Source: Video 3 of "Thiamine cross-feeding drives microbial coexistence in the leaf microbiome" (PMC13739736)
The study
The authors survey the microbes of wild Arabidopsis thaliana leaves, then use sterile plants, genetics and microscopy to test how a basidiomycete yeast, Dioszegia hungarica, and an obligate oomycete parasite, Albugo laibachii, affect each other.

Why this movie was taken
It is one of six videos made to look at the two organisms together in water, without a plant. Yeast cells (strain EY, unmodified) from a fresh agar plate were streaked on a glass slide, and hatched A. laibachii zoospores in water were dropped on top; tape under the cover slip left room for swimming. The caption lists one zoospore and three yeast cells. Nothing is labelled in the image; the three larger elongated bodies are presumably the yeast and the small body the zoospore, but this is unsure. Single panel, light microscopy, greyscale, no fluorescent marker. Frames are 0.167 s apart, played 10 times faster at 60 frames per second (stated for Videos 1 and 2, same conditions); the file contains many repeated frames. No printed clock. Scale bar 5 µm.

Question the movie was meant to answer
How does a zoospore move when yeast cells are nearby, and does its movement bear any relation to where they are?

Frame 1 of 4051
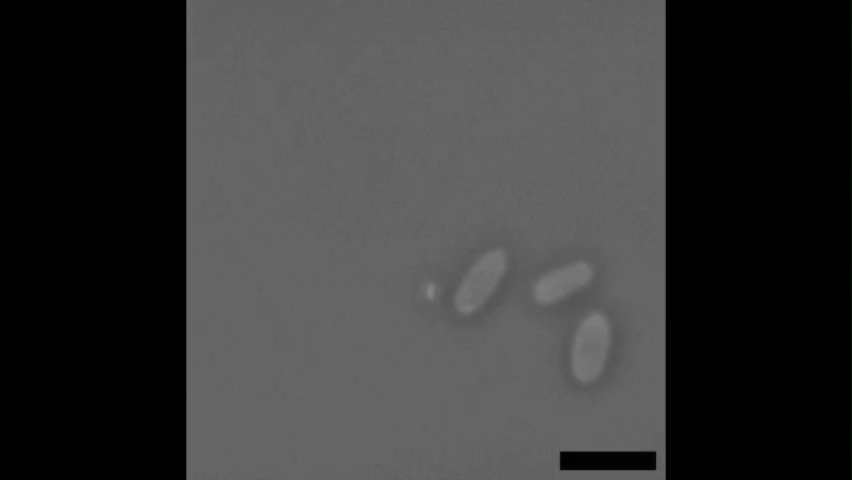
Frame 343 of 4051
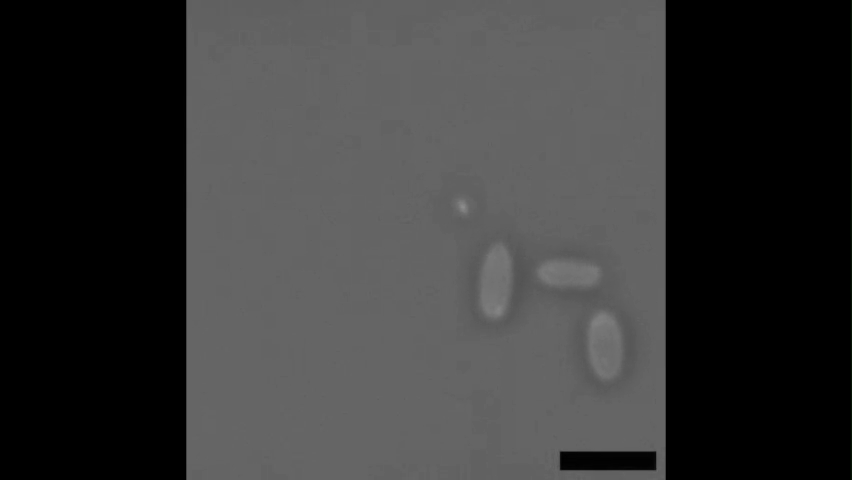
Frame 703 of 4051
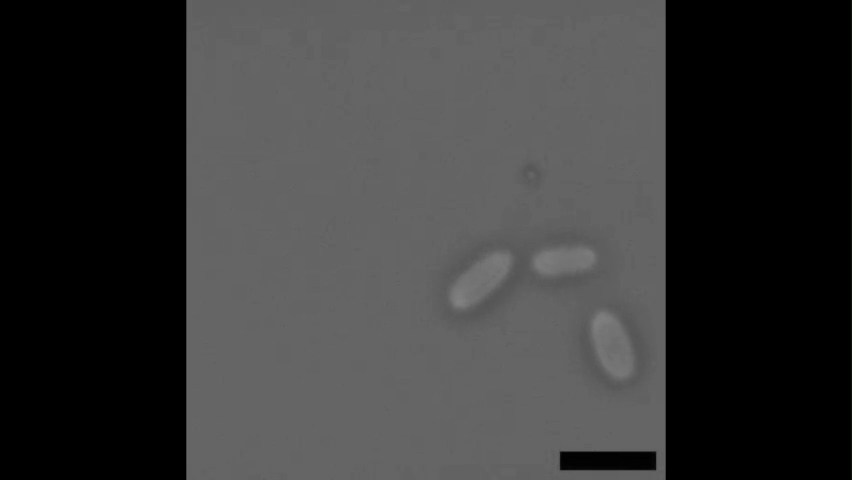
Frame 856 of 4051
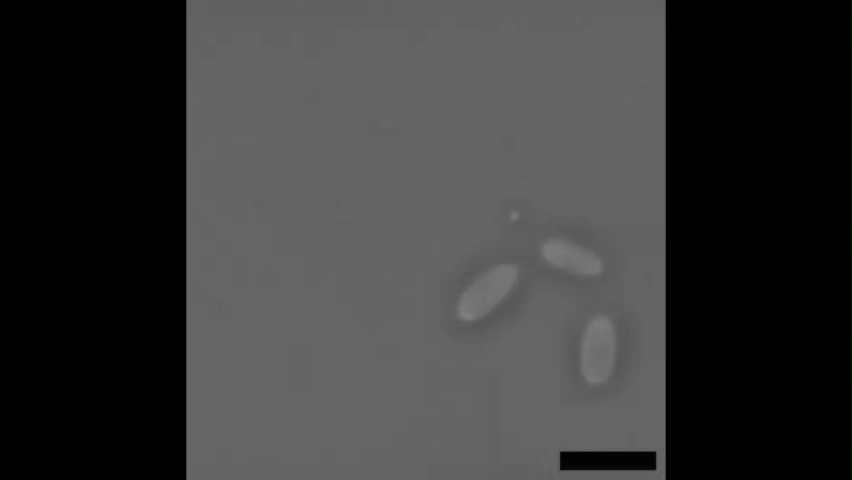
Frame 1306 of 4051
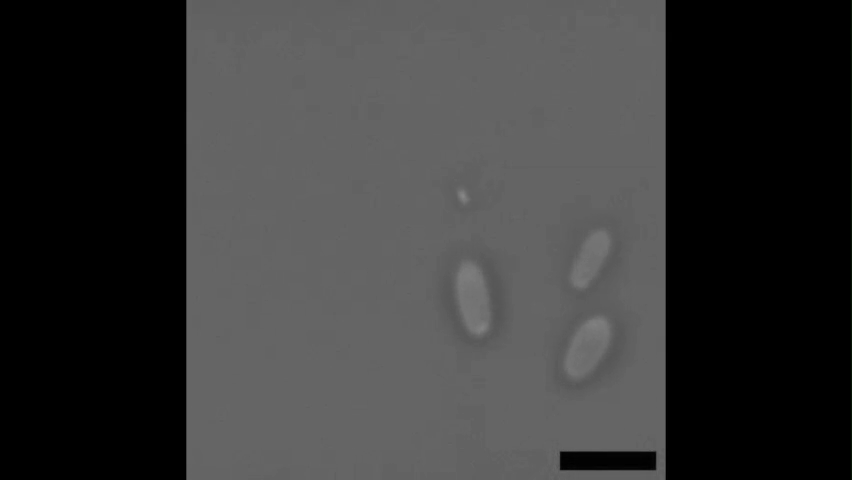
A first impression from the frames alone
The third yeast is probably anchored by one pole and swings around it, so it is not freely suspended. The notes treat all three yeasts as suspended cells jostled independently, and mention only that this one shifts less than 1 µm net. Following its two ends across the contact sheets shows a stricter pattern. The pole facing the narrow cell at the start stays within roughly 0.3-0.5 µm of one place in every sampled frame. The opposite pole sweeps several micrometres, turning the cell through about 100° (compare frames 695, 1042, 1968 and 3588). The cell centre shifts toward whichever side the free end swings, as a pendulum does. A freely diffusing rod turns about its middle and its centre wanders, as the other two cells do. The simplest reading is a small, flexible attachment of one pole to the glass, which lets the cell turn and perhaps tip (it looks shorter at 2953). The attachment material is a guess: a bud-scar remnant, local mucilage or a polar adhesin. One-pole attachment could matter for how this yeast holds onto a leaf. It also gives an internal reference: with one pole fixed, stage drift must be small, so the other cells really move. Positions are eye estimates from the contact sheets.

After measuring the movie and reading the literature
One yeast cell swings from a fixed end
In a movie of leaf yeasts in water, one of three yeast cells is held near one end and swings around that point through about 110 degrees, while its two neighbours drift and turn freely.

The tests that would show what holds this cell (gentle flow, surface stains, contact imaging) need new samples and were not run. What follows is a finding about motion in one cell of three.

The movie shows three elongated Dioszegia cells and a small body, presumed the zoospore. I segmented the yeasts in 579 of 579 sampled frames and asked which point of each body moves least. For the third cell it lies 1.55 µm from the centre, just inside the pole that first faces the narrow cell. It keeps within an rms of 0.25 µm while the cell turns through 112°. The outline pole stays within 0.60 µm of its mean place; the other pole sweeps 5.4 µm. The centre follows an arc, and the pivot's mean squared displacement stops growing while the centre's keeps rising. That is restraint, not slow wandering. The two neighbours, over matched lags, turn about their middles. None of 26,442 simulated free rods kept a point so still.

The simplest cause is a small flexible link near one pole. That it is adhesive, and that it goes to the glass, is untested; an unseen scrap of colony material could be the link. The hold is loose: the mean pivot shifts about half a micrometre late on, and over the shortest lag the least-moving point is less polar, at 1.15 µm. A shortened outline around frame 2955 suggests tipping. If the link goes to the slide, stage drift is at most about half a micrometre, and the neighbours' larger movements are real.

I found no second case. None of 42 tracks in Videos 1, 2, 5 and 6 comes close: the lowest pivot-to-centre ratio is 0.76, against 0.30 here. Those tracks are shorter and cruder, and I did not test whether a planted pivot would be found. Video 4 was not testable: my only track there matches the scale bar, so my earlier statement that a yeast was measured as immobile is withdrawn. By eye that yeast looks unmoved in eight frames.

The passages of the paper that I read do not mention yeast attachment (peer review passages). The nearest paper opened reports that Rhodotorula glutinis, another basidiomycete yeast, attaches to fungal spores mostly by its poles. Two older papers on Rhodosporidium may be closer but could not be opened. Confined motion of tethered bacteria on glass is also known.

So the motion is solid, the likely cause ordinary, and what is new is one swinging Dioszegia cell. One cell cannot show that its pole is stickier than its flank, and it says nothing about zoospore attraction.

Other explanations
1. Free rod still by chance: 0 of 26,442 simulated rods; the MSD plateau also argues against it. The simulation assumes memoryless steps, and the step sizes include segmentation noise. Below 1%.
2. Lopsided cell with a heavy or draggy pole, not bound: its pivot MSD should keep growing, not plateau (inference). About 3%.
3. Linked to an unseen object (debris, out-of-focus bud, thread or gel from the colony) that is itself fixed: not excluded; nothing is seen in 16 enlarged frames. About 20%.
4. Stage drift: cannot hold one pole of one cell while the neighbours' centres wander 1.3 to 1.8 µm rms. Below 1%.
5. Hemmed in by neighbours or pushed by the small body: the pole stays in place through the whole movie while both change position; contact was not scored frame by frame. About 1%.
6. Pole-specific adhesive, as the source of the link under the best explanation: precedent in a red yeast; nothing here shows that poles are special, and 0 of 42 other tracks show it. About 20%.

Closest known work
Nearest opened: PMC4853683 (passages read). Rhodotorula glutinis, another basidiomycete yeast, attaches to Botrytis spores mostly by its poles near budding sites; FITC-ConA and India ink stain the poles. Same: pole-first attachment. Differs: species, target, and no swinging. Left as new: one Dioszegia cell seen swinging from one end.
PMC5491521 (passages read): confined Brownian motion of coccal bacteria on glass through flexible tethers. Same: confined motion used to infer a bond. Differs: cocci, vibrations of tens of nm.
PMC13219490 (passages read): Aureobasidium colonising plastic and wood; no polar attachment in the passages read.
PMC91048 and PMC91314 (Buck & Andrews 1999; not in the open collection): known only by title, on bud-site adhesives and charge-mediated adhesion of Rhodosporidium toruloides. Possibly closer than any paper I could open.
One search for Dioszegia adhesion found no paper on it.

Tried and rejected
Corrected from my first version: the immobile 'yeast' tracked in Video 4 is at the position of the scale bar, 6.4 by 2.0 µm, rms 0.001 µm, so it is withdrawn; and the stretch I viewed, frames 813 to 1205, is Video 6, not Video 5.
Whole-movie least-variance point alone is ambiguous (narrow cell -0.90 µm); lagged steps put it at -0.05 to -0.25 µm for lags up to 40. Swapping the third cell's angles onto the neighbours' paths gave rms 1.67 and 1.40 µm.
Sideways-step and rotation correlation is not specific by itself: it reaches 0.78 in Video 6 and 0.63 in Video 5 without a still pole. The lowest MSD ratios, 0.76 (Video 6) and 0.77 (Video 5), remain weak after subtracting shared drift where enough cells allowed it. In the Video 6 stretch viewed, cells jostle close together and no held pole is evident.
A first DIC segmentation printed nothing and was rerun. Real time was not used because repeated frames could not be separated.

